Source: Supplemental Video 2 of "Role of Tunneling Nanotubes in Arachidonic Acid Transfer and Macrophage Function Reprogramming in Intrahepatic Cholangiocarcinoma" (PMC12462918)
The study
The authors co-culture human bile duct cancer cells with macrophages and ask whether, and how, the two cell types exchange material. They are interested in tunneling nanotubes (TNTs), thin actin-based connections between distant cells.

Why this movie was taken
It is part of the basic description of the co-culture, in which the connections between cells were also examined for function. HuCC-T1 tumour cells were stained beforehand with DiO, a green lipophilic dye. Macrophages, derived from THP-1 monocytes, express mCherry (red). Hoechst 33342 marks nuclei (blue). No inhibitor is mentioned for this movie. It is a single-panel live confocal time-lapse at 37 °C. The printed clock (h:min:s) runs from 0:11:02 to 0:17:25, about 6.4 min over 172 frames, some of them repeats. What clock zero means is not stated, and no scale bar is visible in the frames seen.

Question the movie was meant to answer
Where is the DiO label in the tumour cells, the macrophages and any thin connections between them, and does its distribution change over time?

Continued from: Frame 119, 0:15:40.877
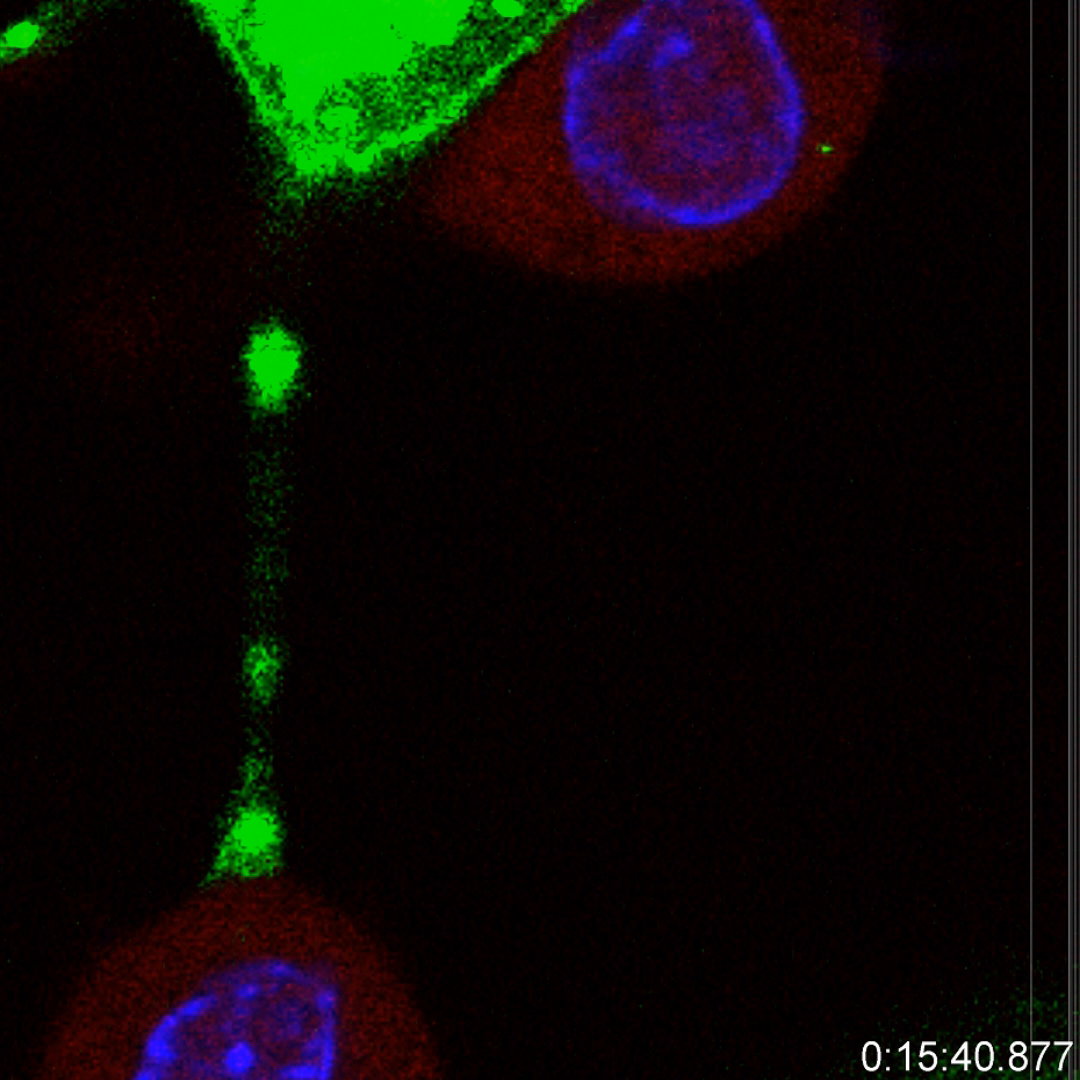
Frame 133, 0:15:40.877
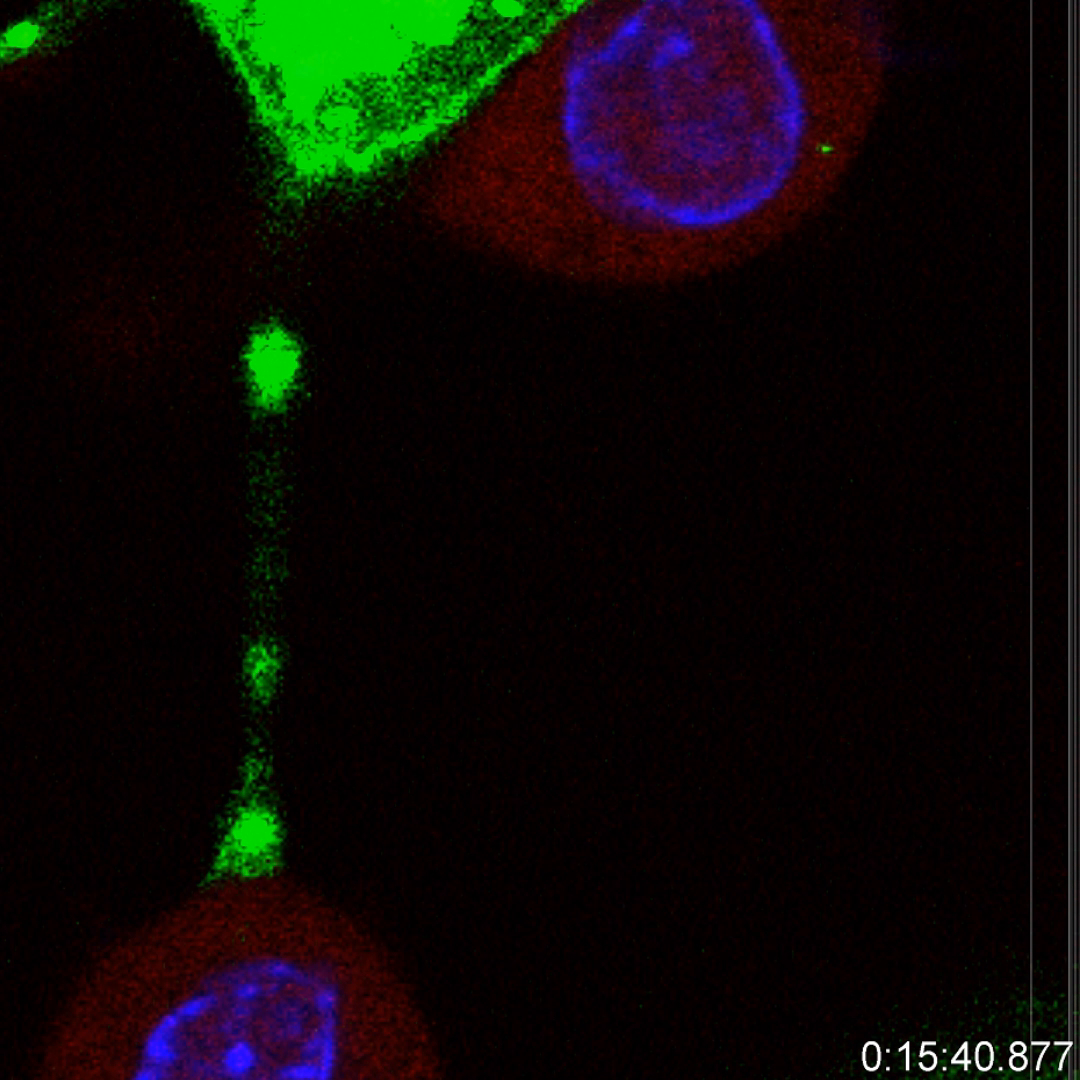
The cells have not advanced in time: the clock still reads 0:15:40.877, and the tumour cell, its process and both macrophages are the same recorded moment shown again. The ring-like outline in the tumour cell, the faint spot beneath the foot and the brighter speck in the adjacent macrophage therefore gain no support.

The nine distinct time points, spanning about 279 s, still show continuous DiO labelling stopping at the distant macrophage's edge; a faint isolated spot inside would mean packaged membrane, not lipid flowing across. The macrophage's own label offers a second, weak test of the contact. Its mCherry looks diffuse through the cytoplasm, so an open tube should let some of it enter the process, yet the process is no brighter than the empty background. This fits a closed or restricted contact, but the macrophage's mCherry is dim and a narrow tube holds very little cytoplasm, so mCherry could be present below detection.

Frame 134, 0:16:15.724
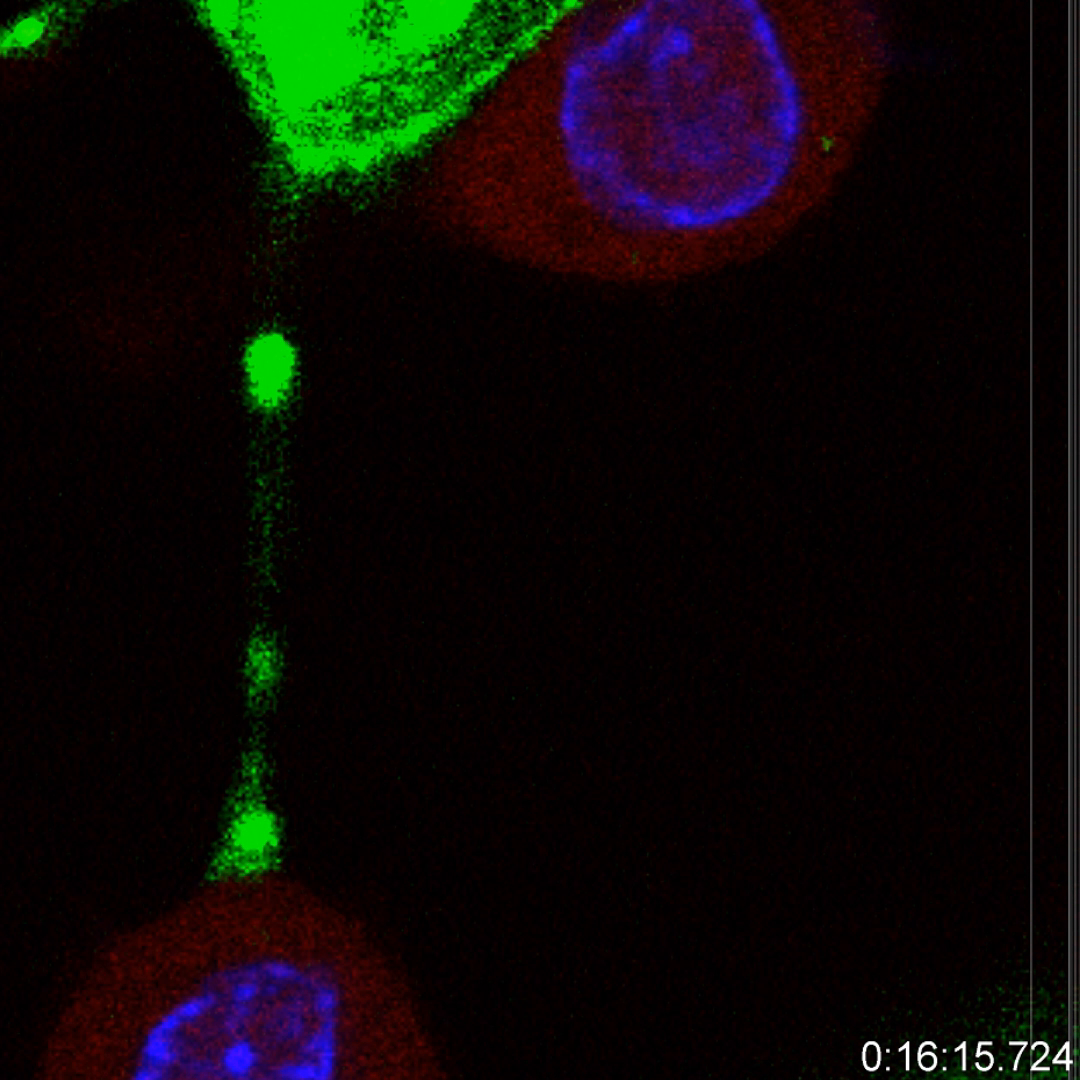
The large swelling is tightening in place rather than travelling. Over this 35 s it loses its ragged fringe and becomes a smoother, more compact oval, with its centre almost unmoved at the tenth distinct time point, about 314 s in. Surface tension could be rounding a membrane bulge, or enclosed vesicles may be packing together. Sharper focus could look the same, and the tube just beyond is also slightly clearer, so this need not mean lipid has spread from the swelling. The small swelling beyond and the foot barely change. Beneath the foot, the distant macrophage shows a faint DiO spot for a third time, a short distance to one side of the last, as a small mobile endosome would; it is no brighter, so nothing suggests it is filling.

In the tumour cell, the ring-like outline is gone, replaced by DiO-rich bands running along the edge facing the adjacent macrophage. That weakens my endosome or vacuole reading: a stable compartment would have had to move or leave the plane. The adjacent macrophage's speck dims without moving far, again favouring focus changes over continuing uptake.

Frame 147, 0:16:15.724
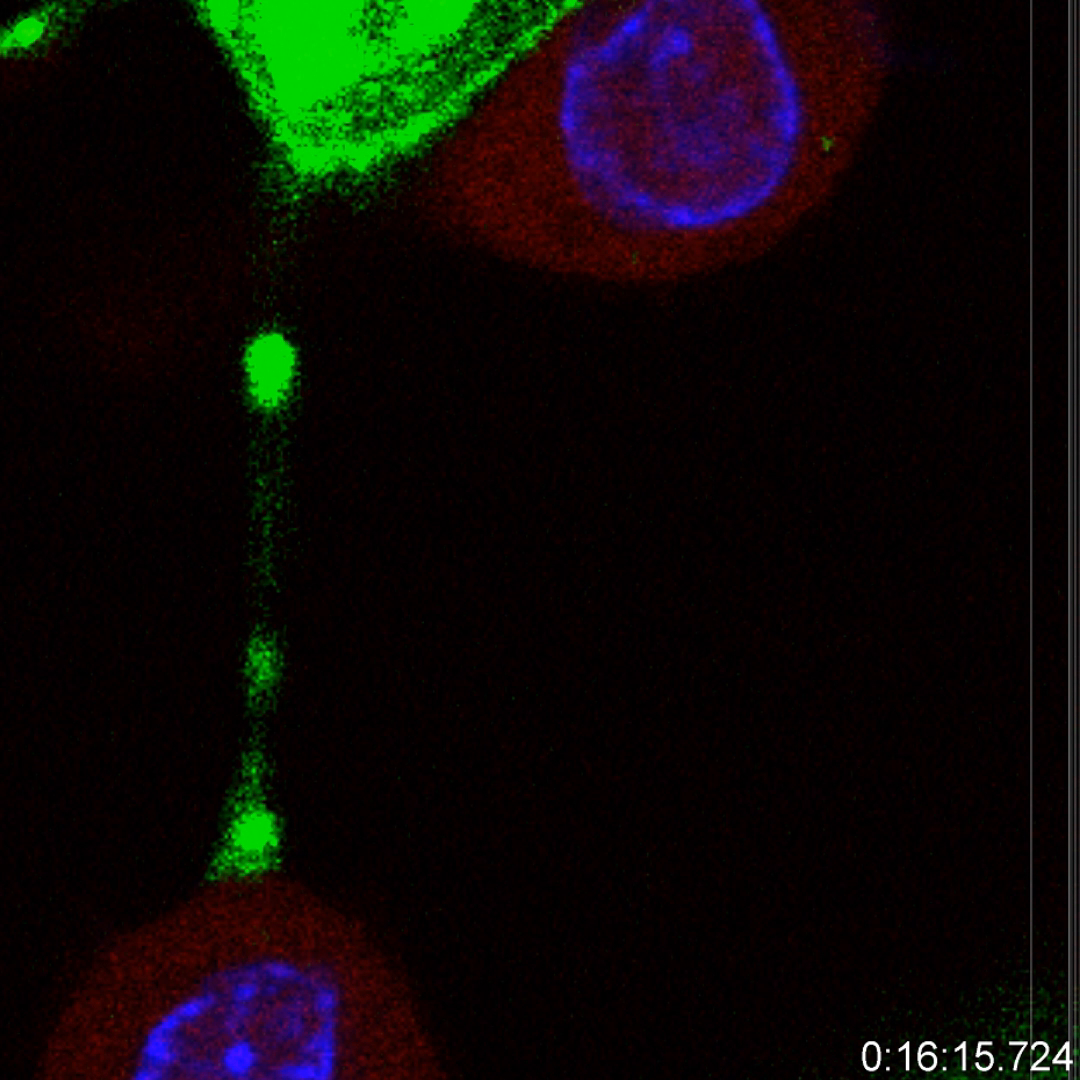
The cells have not advanced in time: the clock still reads 0:16:15.724, and the tumour cell, its process and both macrophages are the same recorded moment shown again. The compact large swelling and the DiO-rich bands in the tumour cell therefore gain no support.

The adjacent macrophage offers a useful comparison over the ten distinct time points. It lies against the heavily labelled tumour cell body, yet holds only a tiny speck and a second, dim one near its free edge, where a similar dim speck appeared at 0:13:56. Close apposition alone is evidently not spreading DiO visibly into a neighbour, as expected if the two plasma membranes stay separate. The distant macrophage resembles this: its cytoplasm beyond the foot is unlabelled except for a faint spot in the last three images. Both cells thus look as though they hold occasional packaged membrane, with no spread of lipid, which fits a closed tip. The comparison is limited, because the two contacts differ greatly in size and dim label in either macrophage could be missed.

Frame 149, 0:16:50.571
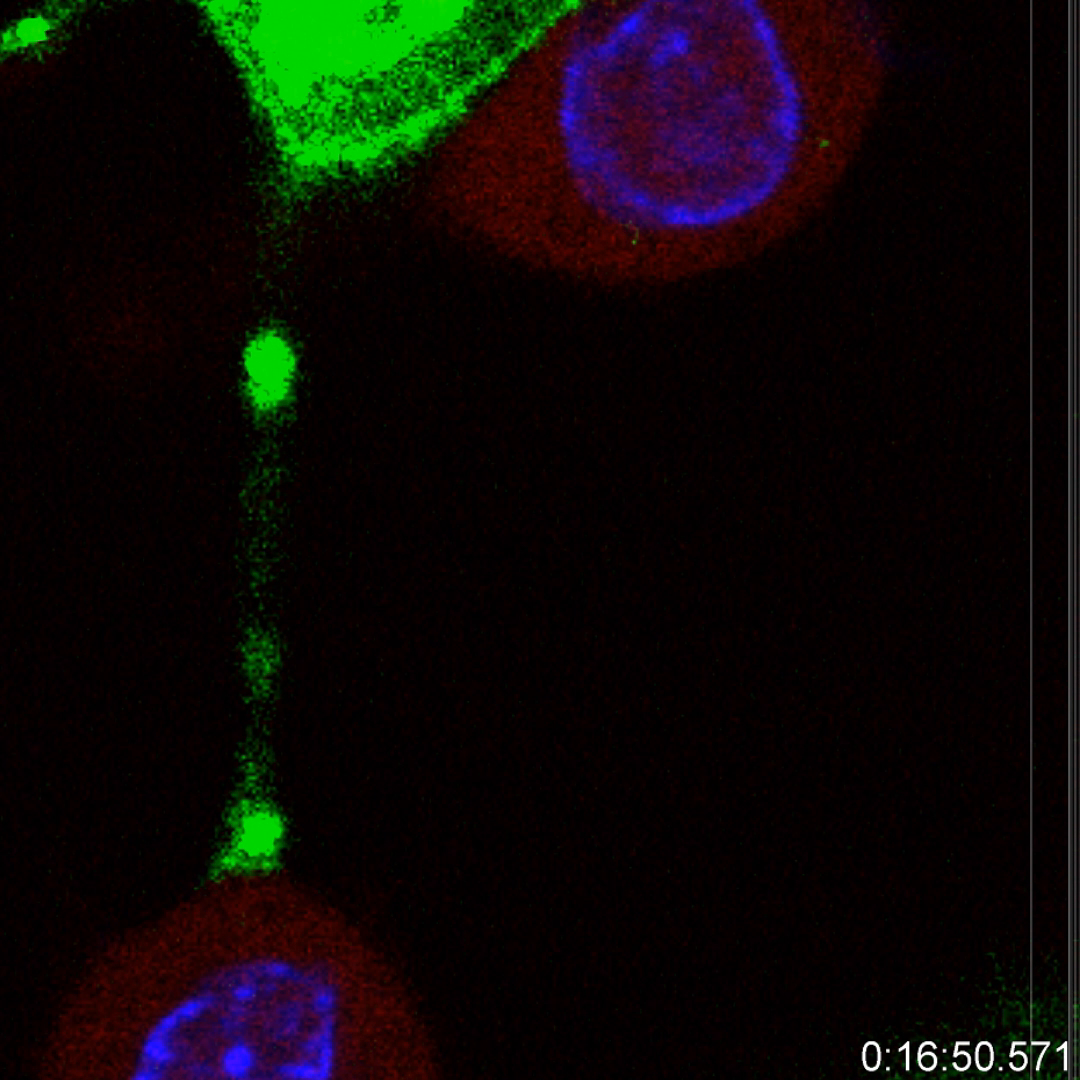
The adjacent macrophage probably does hold a second small DiO-labelled compartment. The dim speck near its free edge is replaced by a clearer, slightly curved one about a tenth of a nuclear width farther in, beside the nucleus. If it is the same object, it could be an endosome moving inward along microtubules, but two dim sightings cannot establish that or show how the DiO arrived. The original speck hardly moves.

The large swelling stays put at the eleventh distinct time point, about 348 s in, but regains a fuzzy fringe. Its tightening was therefore not lasting, and focus or shape fluctuation explains it better than progressive rounding or packing. The thin tube beyond bows slightly sideways and looks more diffuse, as a flexible tube would between attached ends. The small swelling farther from the macrophage fades by about a quarter along with it, so the tube has probably tilted partly out of focus. The foot's core is a little rounder, with DiO ending sharply at the distant macrophage's edge, and the faint spot beneath it is weaker, close to the limit of detection.

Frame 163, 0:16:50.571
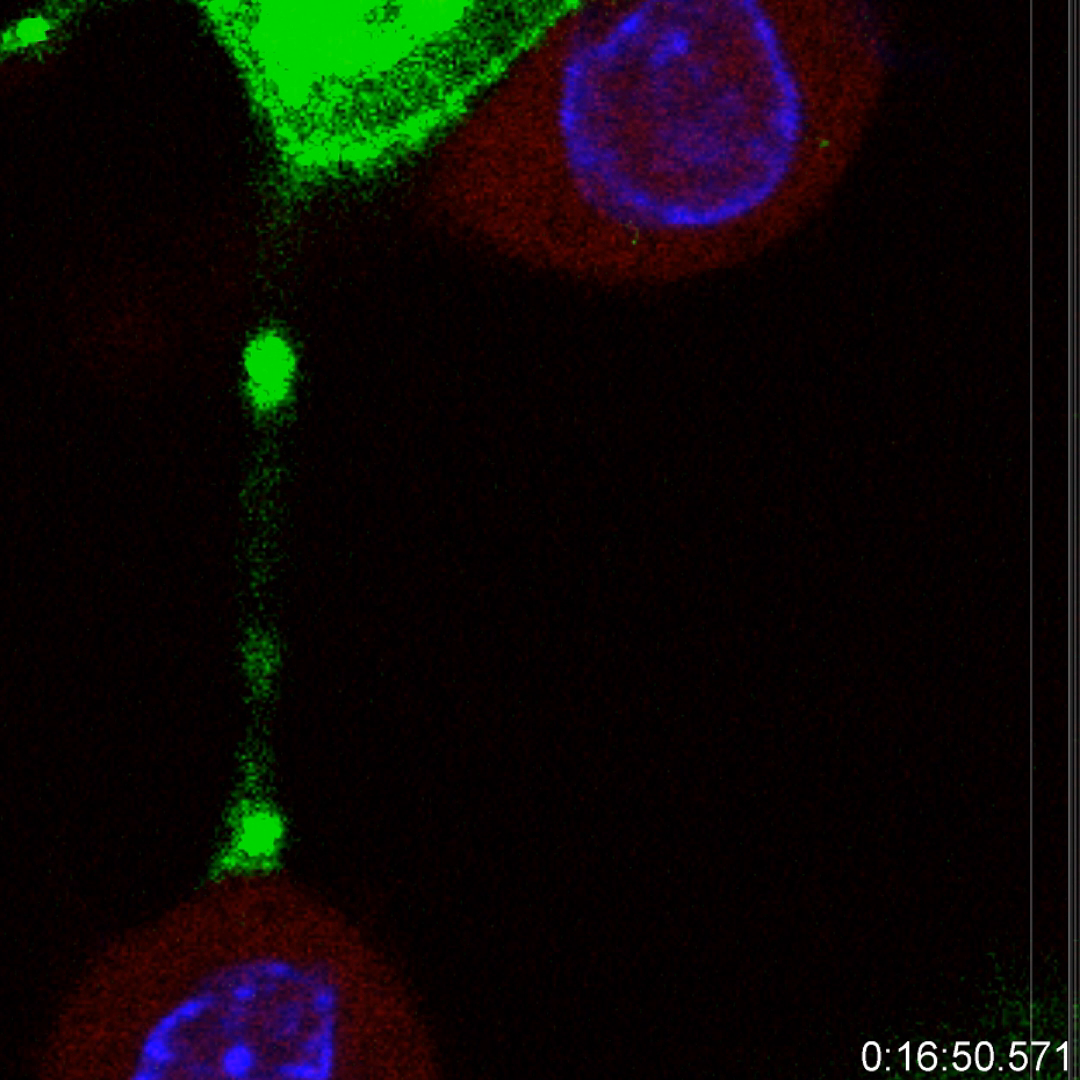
The cells have not advanced in time: the clock still reads 0:16:50.571, and the tumour cell, its process and both macrophages are the same recorded moment shown again. The curved speck in the adjacent macrophage therefore gains no support from being seen twice.

Even if real, neither speck there would point to nanotube transfer. Macrophages in general also take up tumour-cell vesicles, debris and bits of a neighbour's membrane, and lipid dyes can travel with all of these; this macrophage also touches the tumour cell body directly. The distant macrophage is the cleaner test. Through eleven distinct time points, about 348 s, the continuous DiO labelling stops at its edge, and only a faint spot beneath the foot in the last four images hints at membrane inside. Only gain in the macrophage can be judged, because the tumour cell's DiO is too saturated to reveal a small loss.

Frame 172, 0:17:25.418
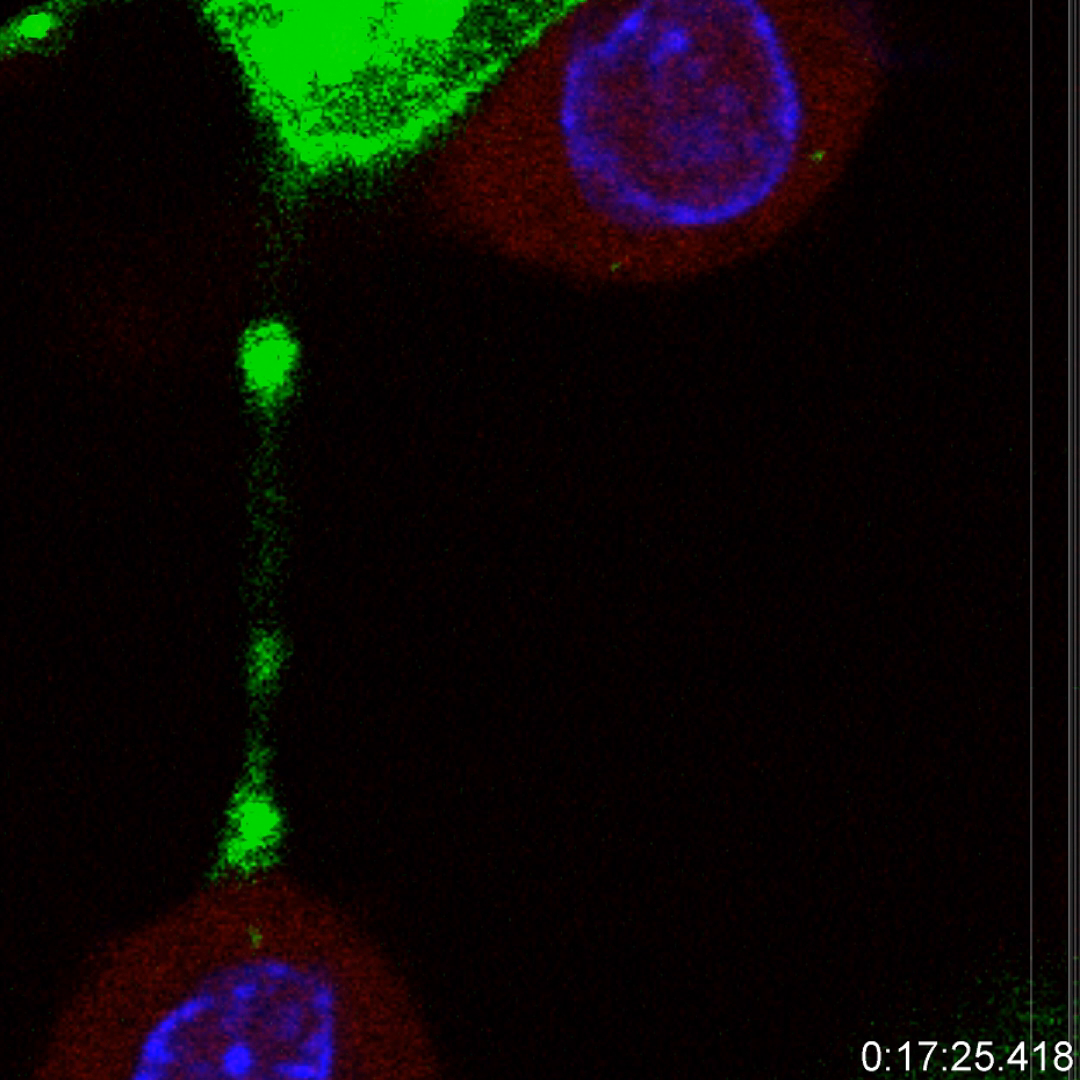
The distant macrophage now shows a clear DiO-labelled compartment, a candidate for tumour membrane taken up at the connection. A small, elongated speck lies in its cytoplasm directly beneath the foot, about 70% of the way to the nucleus, and is several times brighter than the faint spots seen in the same small area since 0:15:06. The earlier seven time points show nothing there. Over the same 35 s, the foot's compact core becomes ragged and spreads into the skirt, so a piece may have pinched off and been carried inward. The faint precursors make another reading at least as likely: a compartment already inside the macrophage has come into focus. The crossing itself was not captured.

This tempers my lean toward a closed contact as a barrier to transfer: macrophages can also engulf or nibble a closed tip. The large swelling moves about an eighth of its length toward the tumour cell, along with the tumour cell's edge and the foot's core, so it is not the visible source and the link may be under a pull.

In the adjacent macrophage, the second speck persists but lies back near the free edge. That supports a real, mobile compartment, but not steady inward transport.

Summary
A DiO-loaded bile duct tumour cell stays linked to a distant macrophage by a thin process with a flared foot, a candidate tunneling nanotube. DiO reports tumour-derived membrane, not cargo identity, and actin is unlabelled.

From 0:11:02 to 0:17:25, at twelve distinct time points about 35 s apart, the link persists. Its large swelling never advances toward the macrophage; it ends about a fifth of its length nearer the tumour cell and probably holds tethered or jammed extra membrane. The small swelling nearest the foot drifts the same way, while the other stays in place. A DiO-poor gap beside the foot (0:12:46) carries signal again by 0:13:21.

The distant macrophage shows no internal DiO through 0:14:31. Faint spots lie beneath the foot at 0:15:06, 0:15:40, 0:16:15 and 0:16:50, and a speck several times brighter lies there at 0:17:25. The adjacent macrophage holds one speck in every image but one, and a second, dimmer one at 0:13:56 and from 0:16:15 on. Focus changes could explain much of the patchiness in the tumour cell.

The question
The movie answers partly. DiO's location is clear: it fills the tumour cell and the process, including swellings and foot (0:11:02 onward), while both macrophages stay almost free of it, without even a labelled rim beside the foot. Its distribution changes only modestly: membrane rearranges along the process and foot (0:12:46, 0:14:31, 0:15:40), without visible bulk delivery.

The spots beneath the foot (0:15:06 to 0:17:25) suggest that a little tumour membrane is inside the distant macrophage late on. No crossing was captured, and a compartment already inside could have drifted into focus. One optical plane, sparse sampling and a saturated tumour cell leave an open tip, closed contact or occasional uptake unresolved.

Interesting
1. The link may bear tension. Between 0:11:02 and 0:17:25, the tumour cell's edge recedes by about a tenth of a nuclear width, and the foot core and large swelling shift the same way. The macrophage's edge bulges toward them beneath the foot while its nucleus stays put, arguing against stage drift. One small swelling hardly moves, however, so the tube is not simply sliding, and the macrophage could be pushing outward. Moderately sure of the movement, less of the cause; test by laser-cutting the process and measuring recoil.

2. A second process, probably from the same tumour cell, carries a DiO-rich swelling that moves progressively toward the cell body (0:12:46, 0:14:31, 0:15:40, 0:17:25). If a macrophage nucleus is about 10 µm wide, as in the authors' companion movie, it travels at only about 6 nm/s. That is slower than mitochondria in heart-cell nanotubes (17.5 nm/s on average, PMC5833423). The process and the tumour cell's edge shift the same way, so retraction is likelier than motor transport. The movement is fairly sure, the mechanism is not; test with faster imaging, actin and microtubule labels, and motor inhibitors.

3. The foot stays DiO-rich against an almost DiO-free macrophage. This could mean a closed, adhesive contact, which the macrophage might nibble. Low confidence; test by photobleaching the foot, labelling macrophage membrane and endosomes, electron microscopy, and blocking phagocytosis.

